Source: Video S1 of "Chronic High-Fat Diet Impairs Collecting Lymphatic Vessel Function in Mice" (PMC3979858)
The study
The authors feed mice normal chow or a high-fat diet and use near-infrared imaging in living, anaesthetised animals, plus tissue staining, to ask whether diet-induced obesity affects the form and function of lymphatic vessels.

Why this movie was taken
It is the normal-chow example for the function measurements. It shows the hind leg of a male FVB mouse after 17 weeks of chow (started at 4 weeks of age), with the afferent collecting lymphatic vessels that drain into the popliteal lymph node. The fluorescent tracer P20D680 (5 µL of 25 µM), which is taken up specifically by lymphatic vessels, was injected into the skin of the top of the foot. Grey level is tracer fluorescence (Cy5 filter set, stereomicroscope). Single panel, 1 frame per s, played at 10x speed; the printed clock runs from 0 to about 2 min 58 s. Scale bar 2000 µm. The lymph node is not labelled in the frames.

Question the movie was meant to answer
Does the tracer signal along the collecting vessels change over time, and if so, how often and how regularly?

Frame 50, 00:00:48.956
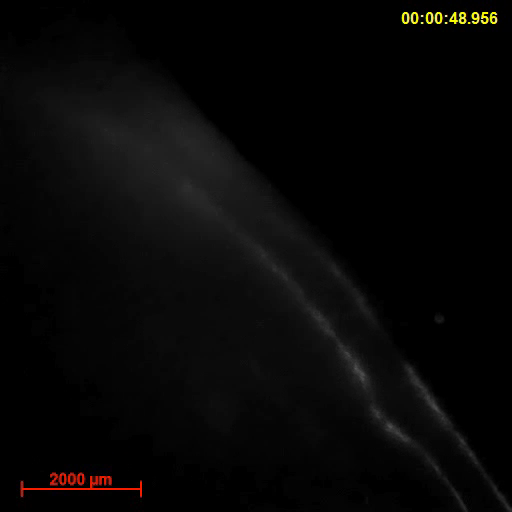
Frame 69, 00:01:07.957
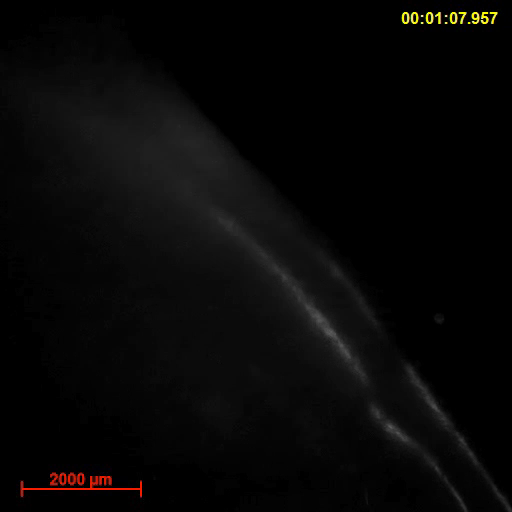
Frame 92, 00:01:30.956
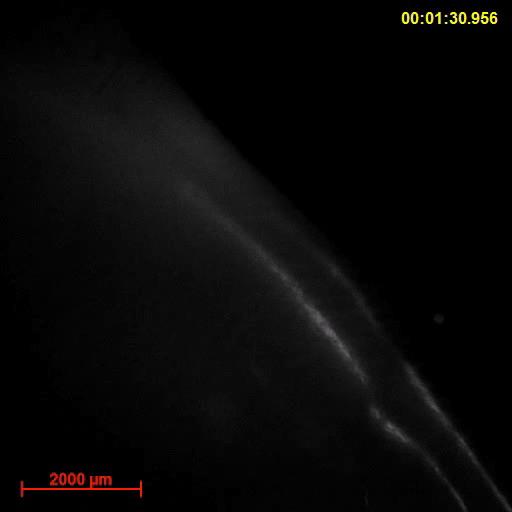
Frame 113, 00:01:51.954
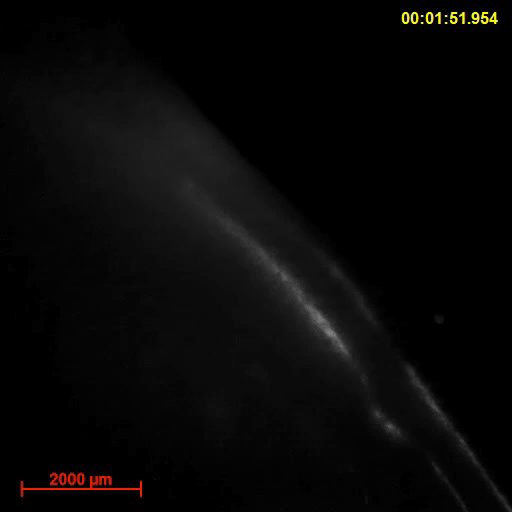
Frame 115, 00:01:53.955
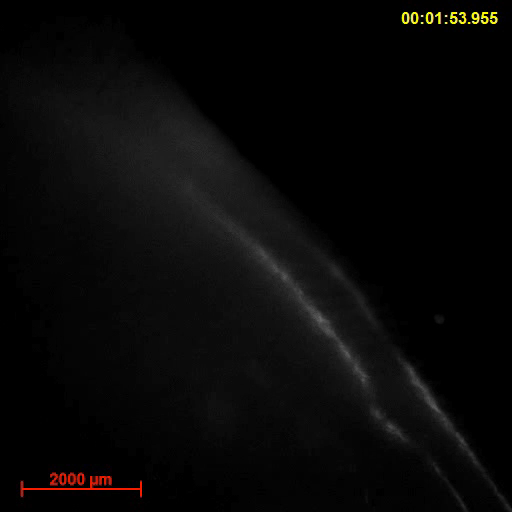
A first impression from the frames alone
Column strokes appear to start at the knee end and squeeze lymph back toward the foot. Seen: in most local strokes (for example about 48, 119, 151 and 177 s) the knee-end patch fades and lymph just footward of it brightens. The middle then dims within 1-2 s and the foot end brightens, so the signal moves against the direction of drainage. Known: isolated collectors can conduct waves in either direction. Inference: a pacemaker near the knee end may drive the column retrogradely in the living animal. Counting signal dips would then score strokes that move little lymph toward the node. Tissue movement, and a knee end that blurs into scatter, are the main weaknesses.

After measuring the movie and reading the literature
Lymph vessel strokes may start at the knee
In a living mouse leg, the knee end of one lymph vessel faded just before 16 of 17 squeezes, and in 16 of 17 some lymph was briefly pushed back toward the foot, though the movie is too slow to prove which end contracts first.

What this movie cannot decide comes first. At one frame per second both ends of the contracting column start to dim in the same frame, so wave direction rests on which end finishes first. That is the knee end in 13 of 15 measurable strokes, but in strokes away from the codec refresh it is 6 of 8, or 4 of 8 in the middle only, not significant. No muscle signal, valve or pressure is visible.

What is seen is solid. Collecting lymphatics beat, and valves should send lymph toward the node. In this chow-fed mouse the inner collector's middle emptied in 17 abrupt strokes in three minutes. Before 16 of them the knee patch faded by 1-3 s and the next segment footward brightened, more than in time-shifted controls. This holds for dip thresholds of 6-12%, for off-phase strokes (9 of 10) and against shifts that keep the codec phase. In 16 of 17 strokes the foot end of the column brightened. The leg shifted by at most 0.15 px.

Two parts of the reading change. Lymph is not pushed only toward the foot: the knee patch also regains signal in 16 of 17 strokes. In 11 clean strokes about a third of the signal lost from the middle appears at the foot end, is gone by 3 s, and almost none passes the dim site; about half of the loss is unaccounted for. This looks like local sloshing, and net transport is untested. Nor is the knee patch shown to be a pacemaker. Only about half of its dips are followed by a stroke, and 1-3 s over about 1 mm is too slow for conduction. Forward strokes also occur, as at 7, 112 and 169.

In the high-fat movie, 5 of 7 examined outer-collector events are knee-first and 2 are foot-to-knee. The main movie's outer collector has a foot-first event at 115. The K14-VEGF-C movies are mixed or forward by eye.

The source paper plots single-region traces and frequencies, not direction. Knee-first direction is already published: 92.6% of in vivo contractions in exposed mouse popliteal afferents start downstream. What is left is small: in one vessel through intact skin, beats stop at fixed boundaries and the count falls from about 10-11 per minute to about 6 and then 2-4, so region placement could change a reported frequency. Imaging at 20 frames/s with a calcium reporter would settle order and origin.

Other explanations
1. Leg movement or focus shift: at most 0.15 px, and neighbouring zones change in opposite directions. 0.03.
2. Codec refresh: 7 of 17 strokes lie within one frame of a refresh. It cannot create the off-phase strokes or the knee lead (9 of 10 off-phase), but it may create part of the within-column order. As the whole cause 0.03; as a bias on order 0.25.
3. Near-synchronous contraction, with the knee side only finishing or recovering earlier: fits the same-frame start and the loss of significance off-phase. 0.3.
4. Reflux across an incompetent valve: N gains little, D/E almost nothing in 11 clean strokes. 0.1.
5. Foot-started forward strokes: real but another class; at 7, 112 and 169 D empties and M fills.
6. Knee dip and stroke both triggered by filling from the foot, without knee pacing: M and B rise before strokes. 0.25, not exclusive of the main reading.

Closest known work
PMC7600536 (opened) is nearest: mouse popliteal afferents in vivo, space-time maps, 92.6±4.0% of contractions starting downstream. Same vessel group, species and direction. Differs: skin opened, diameter measured, and every wave crossed the whole segment. Left as new here: intact skin, beats that stop at fixed boundaries, visible two-way displacement, all in one vessel of one mouse.
PMC12148206 (opened): rat mesenteric segments biased retrograde at equal pressures; reviews both directions in vivo. Differs: ex vivo.
PMC6650476 (opened): model where downstream-started contraction gives backflow through valves open at rest. Differs: simulation.
PMC10692214 (opened): model with retrograde pacing; simulation.
PMC4785392 (opened): near-infrared contractility in exposed flank collectors; passages read do not address direction.

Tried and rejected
Motion, focus, duplicate frames. Codec refresh as sole cause. Purely footward displacement: A gains in 16 of 17. Large reflux past the dim site. Knee patch as one-to-one pacemaker: only about half of dips precede a stroke. Firm within-column order: not significant off-phase. Exact wave speed: not measurable. My earlier wording that S2 order is always about 1 frame, and a single 2.3/min for the foot-side segment, were too firm and are changed. A guessed id for Kunert 2015 could not be opened.

